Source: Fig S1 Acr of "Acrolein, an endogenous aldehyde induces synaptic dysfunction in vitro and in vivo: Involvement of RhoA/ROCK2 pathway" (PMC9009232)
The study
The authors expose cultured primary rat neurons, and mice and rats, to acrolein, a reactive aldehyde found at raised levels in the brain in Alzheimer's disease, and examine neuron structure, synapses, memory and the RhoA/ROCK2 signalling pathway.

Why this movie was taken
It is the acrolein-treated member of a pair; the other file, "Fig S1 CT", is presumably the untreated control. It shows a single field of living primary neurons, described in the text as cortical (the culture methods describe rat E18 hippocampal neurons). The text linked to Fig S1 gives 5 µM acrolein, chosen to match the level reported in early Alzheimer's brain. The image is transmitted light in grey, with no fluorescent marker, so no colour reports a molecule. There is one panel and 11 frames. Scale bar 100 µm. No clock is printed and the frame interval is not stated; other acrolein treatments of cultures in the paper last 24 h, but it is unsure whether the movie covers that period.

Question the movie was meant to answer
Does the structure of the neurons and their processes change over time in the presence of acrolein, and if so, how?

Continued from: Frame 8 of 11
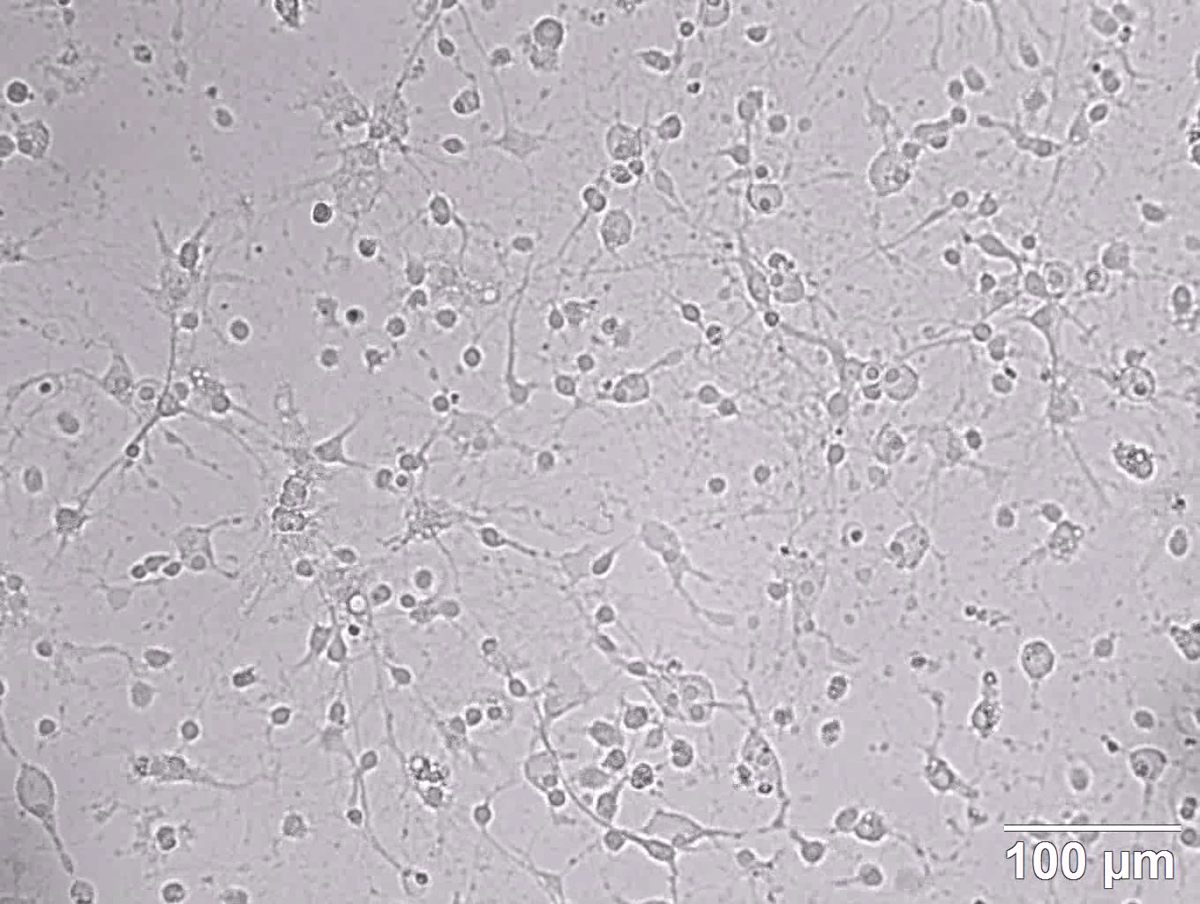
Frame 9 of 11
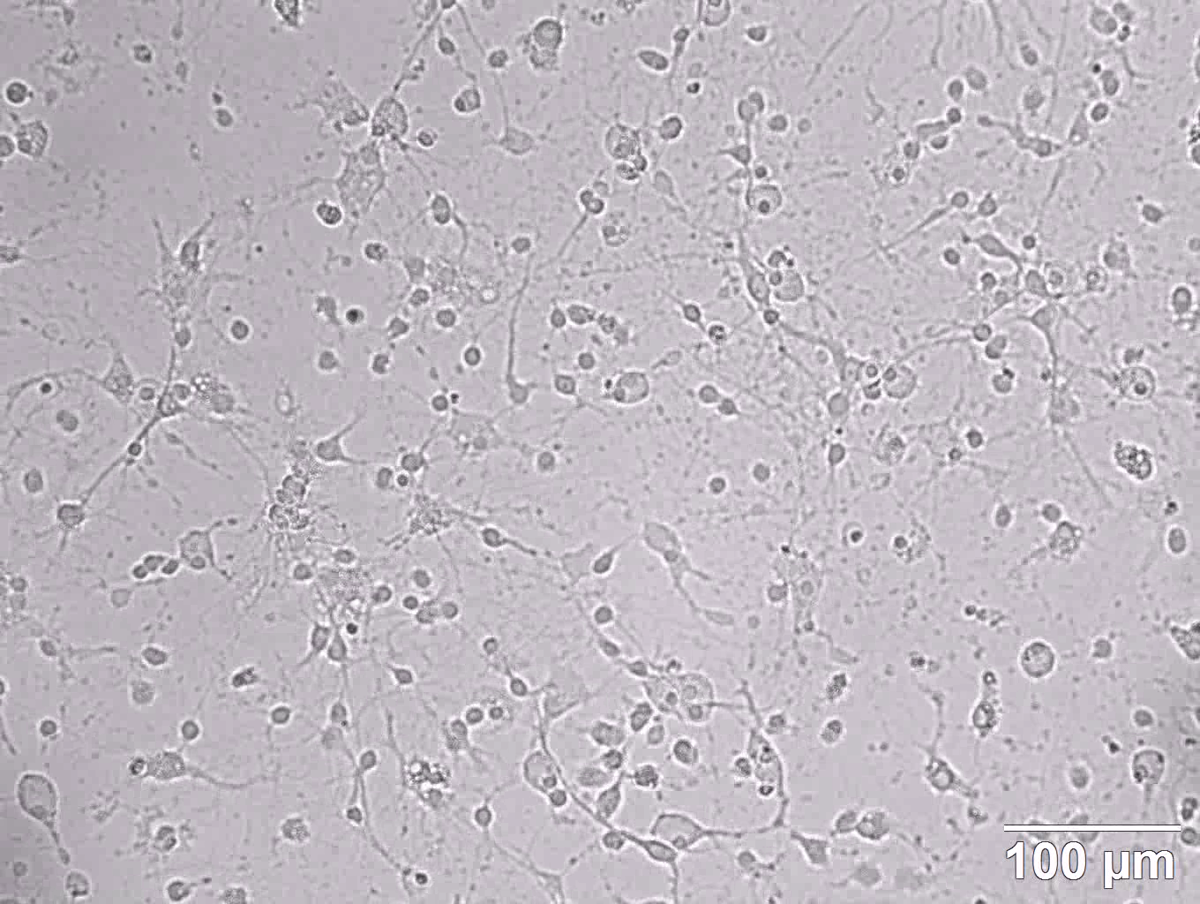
Death of the swollen cells now becomes the main event. Three large, round cells, one in the upper centre and two further right, lose their smooth outlines and shrink to a small, dense nucleus beside a patch of granules; a tapered body that touched the uppermost right-hand cell also fades to a thin, beaded trace. This fits membrane failure after swelling, or late apoptosis with blebbing. The same three cells were thin and spread earlier, then drew in and became sharply outlined before breaking down, so their contraction was a step toward death. The cells packed with vacuoles at the start are still there. In cultured cortical neurons, acrolein at higher doses raises markers of both apoptosis and necroptosis (PMC8203693), but the cause is not visible here.

In the left cluster, the rounded bodies stay lobed and vesicular, and the smooth vacuole below can no longer be found, consistent with fragmentation.

Attached cells, probably glia, still contract: one at the upper left gains a sharp, scalloped edge, the lower-left spindle cell loses its upper process, and the pear-shaped cell at the lower right sheds its tail and becomes round. The thick neurite trunks remain continuous, so they outlast the collapse of these cells.

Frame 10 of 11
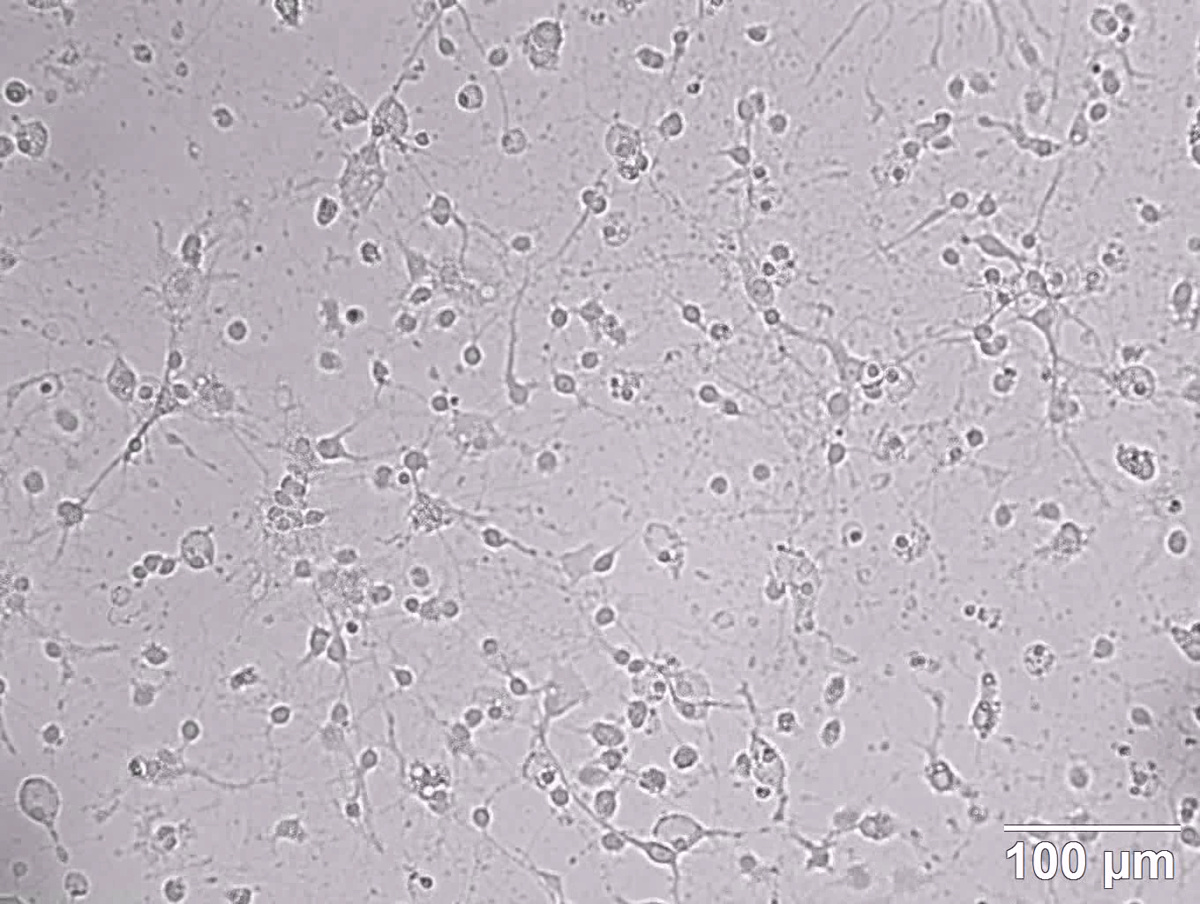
Cell collapse spreads this interval, taking swollen cells and attached cells by different visible changes. Several large, rounded, clear-bodied cells break down into clusters of small granules around a dense nucleus, including one near the field's centre, two toward the lower right and others in the upper right half. The pear-shaped cell that had just lost its tail is among them. Sudden loss of their smooth outlines suggests membrane failure or late apoptotic fragmentation, continuing the deaths noted last time and exceeding them in number.

Among attached cells, a long cell in the middle of the field loses its forked tail, leaving a ragged body and a few isolated remnants along the former path. Those remnants point to fragmentation, not clean retraction. By contrast, an angular cell just beyond the left cluster pulls in its processes and becomes smoothly round, which fits contraction exceeding adhesion. RhoA/ROCK2 could drive this, but is not visible here.

Neurons may share that tension: two spindle-shaped somata strung along a neurite above the rosette round up and draw together. Most thick trunks persist, although the lower process beside the rosette now appears interrupted, so resistance may be weakening locally.

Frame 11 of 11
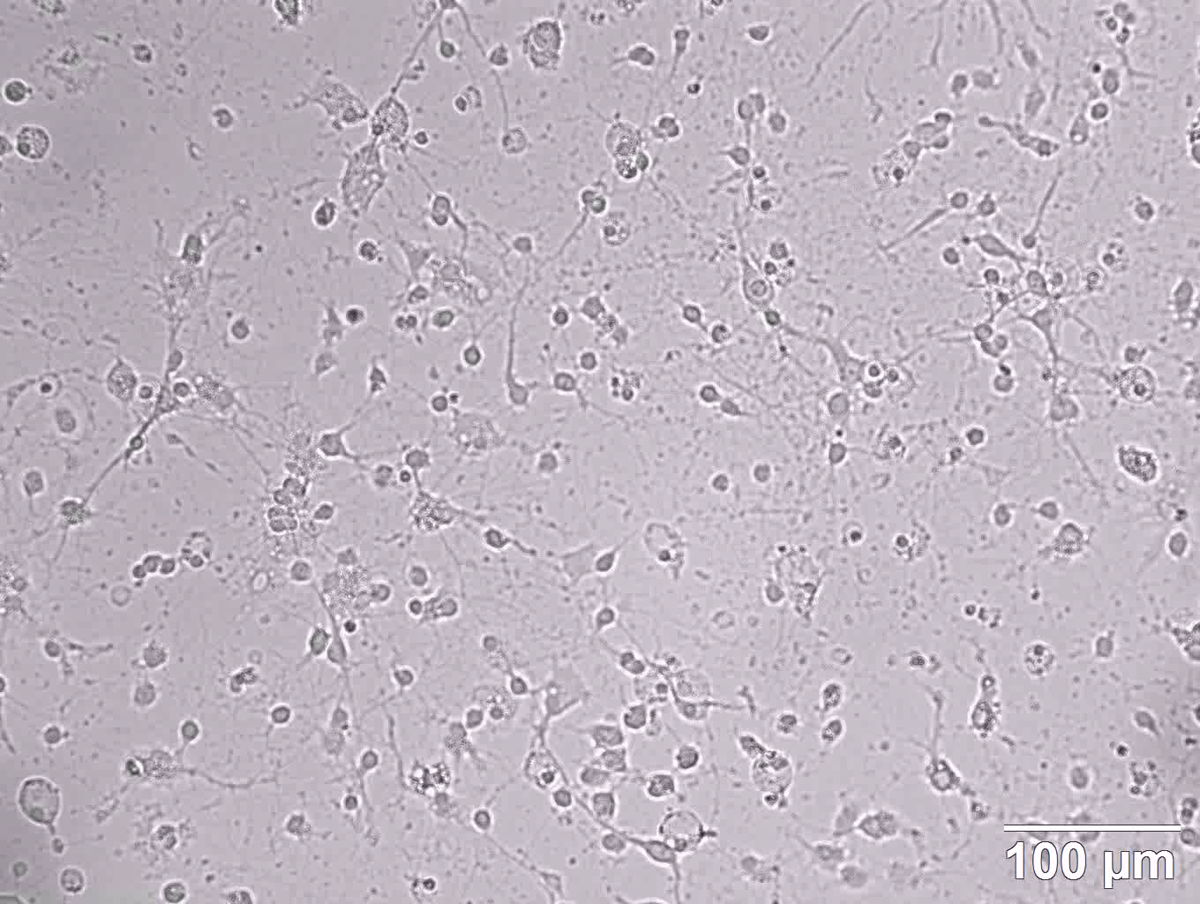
Retraction now takes the arc of processes beside the rosette, extending the interruption I noted last time. The long cell on its right side loses both tapered ends and gathers into a round, granular body with a dark lobe, while the swollen, clear-bodied cell below becomes a sphere with a beaded rim and only a short stump of its rightward process. The upper branch ends in a short, bent remnant. Probably, contraction overcame adhesion as the processes detached or broke; some of the "bundle" was probably these cells' own extensions.

The two neuronal somata above the rosette are now touching, consistent with continued pulling along their neurite. Several rosette cells, however, become angular again, so some attached cells can still re-spread. The cell near the left cluster that rounded last interval, and a smaller round cell at the upper centre, shrink to remnants, continuing the deaths.

The movie ends with patchy process loss and cell death, yet many thick trunks remain. RhoA/ROCK2-driven tension is plausible, but attributing this to acrolein requires the control.

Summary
Neurons keep their processes while microtubule support and adhesion balance actomyosin tension; when that balance fails, processes withdraw or break. No clock or interval is given, so times are frame numbers. In frame 1 a fine neurite mesh links mostly smooth somata, among thin, spread cells that are probably glia and some cells already dead or vacuolated. In frames 2–4 the thin cells gather into sharp-edged, angular bodies, and a multipolar neuron rounds up. In frames 5–8 many cells retract, round or swell, and a few briefly re-extend. One cell condenses in frame 8; then in frames 9–11 rounded cells abruptly break into a dense nucleus and granules, most of them in frames 9 and 10, and processes beside the lower-centre rosette shorten or disappear.

Contraction and death are not separate routes: many cells pass from one to the other. The cells packed with vacuoles at the start largely persist, so the late deaths are mainly among cells that looked spread and intact.

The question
Yes: structure changes over time with acrolein present, by contraction of spread cells, withdrawal or breakage of processes, rounding and late cell breakdown. Several long, fine neurites that can be followed in frames 1 and 4, in the upper right and right of centre, are shortened or broken by frame 11. How much mesh is lost overall is uncertain, because focus changes over frames 1–3 and later debris prevent a reliable total length. Many thick trunks survive.

The control file helps with cause but does not settle it. Over its 15 frames most cells and processes keep their place, and I did not find the wave of rounding and bursting seen here. Likeness between frames 4 and 11 (correlation of image detail after alignment) is about 0.61 there and 0.33 here. Some control cells also condense or lose processes, however, and the two frame intervals, imaging contrast and starting cell densities may differ. In cultured cortical neurons elsewhere, 10 µM acrolein for 8 h did not significantly alter neurites, whereas 20–30 µM caused beading and breaks (PMC8203693). There is no marker for cell type or RhoA/ROCK2 activity, so tension is an inference from shape.

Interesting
1. Many cells follow one order: thin and spread, then sharp-edged and contracted, then round, then a dense nucleus with granules. A flat cell at the lower right does so across frames 4, 6, 9 and 10, an upper-right cell across frames 5, 6, 8 and 9, and the multipolar neuron right of centre rounds by frame 3 and turns granular by frame 9. Lost adhesion may precede membrane failure. Confidence is good for the order and low for the cause; test with caspase and membrane-permeability dyes, with and without a ROCK inhibitor.

2. Many small, smooth somata persist while larger, spread cells collapse. Glia or large neurons may be more sensitive, or the small bodies may already be inactive or dead. Confidence is moderate for the pattern, low for the cause; test with neuronal and glial live labels, a viability dye and glutathione measurement.

3. Two somata draw together along the neurite above the rosette, a granular body is carried some 50 µm into the rosette over frames 3–6, and rosette cells swing between round and angular. Cells may pull on one another as anchorage weakens, with contraction still reversible. Confidence is low to moderate; test by cutting single processes with a laser and measuring recoil, against untreated cultures.

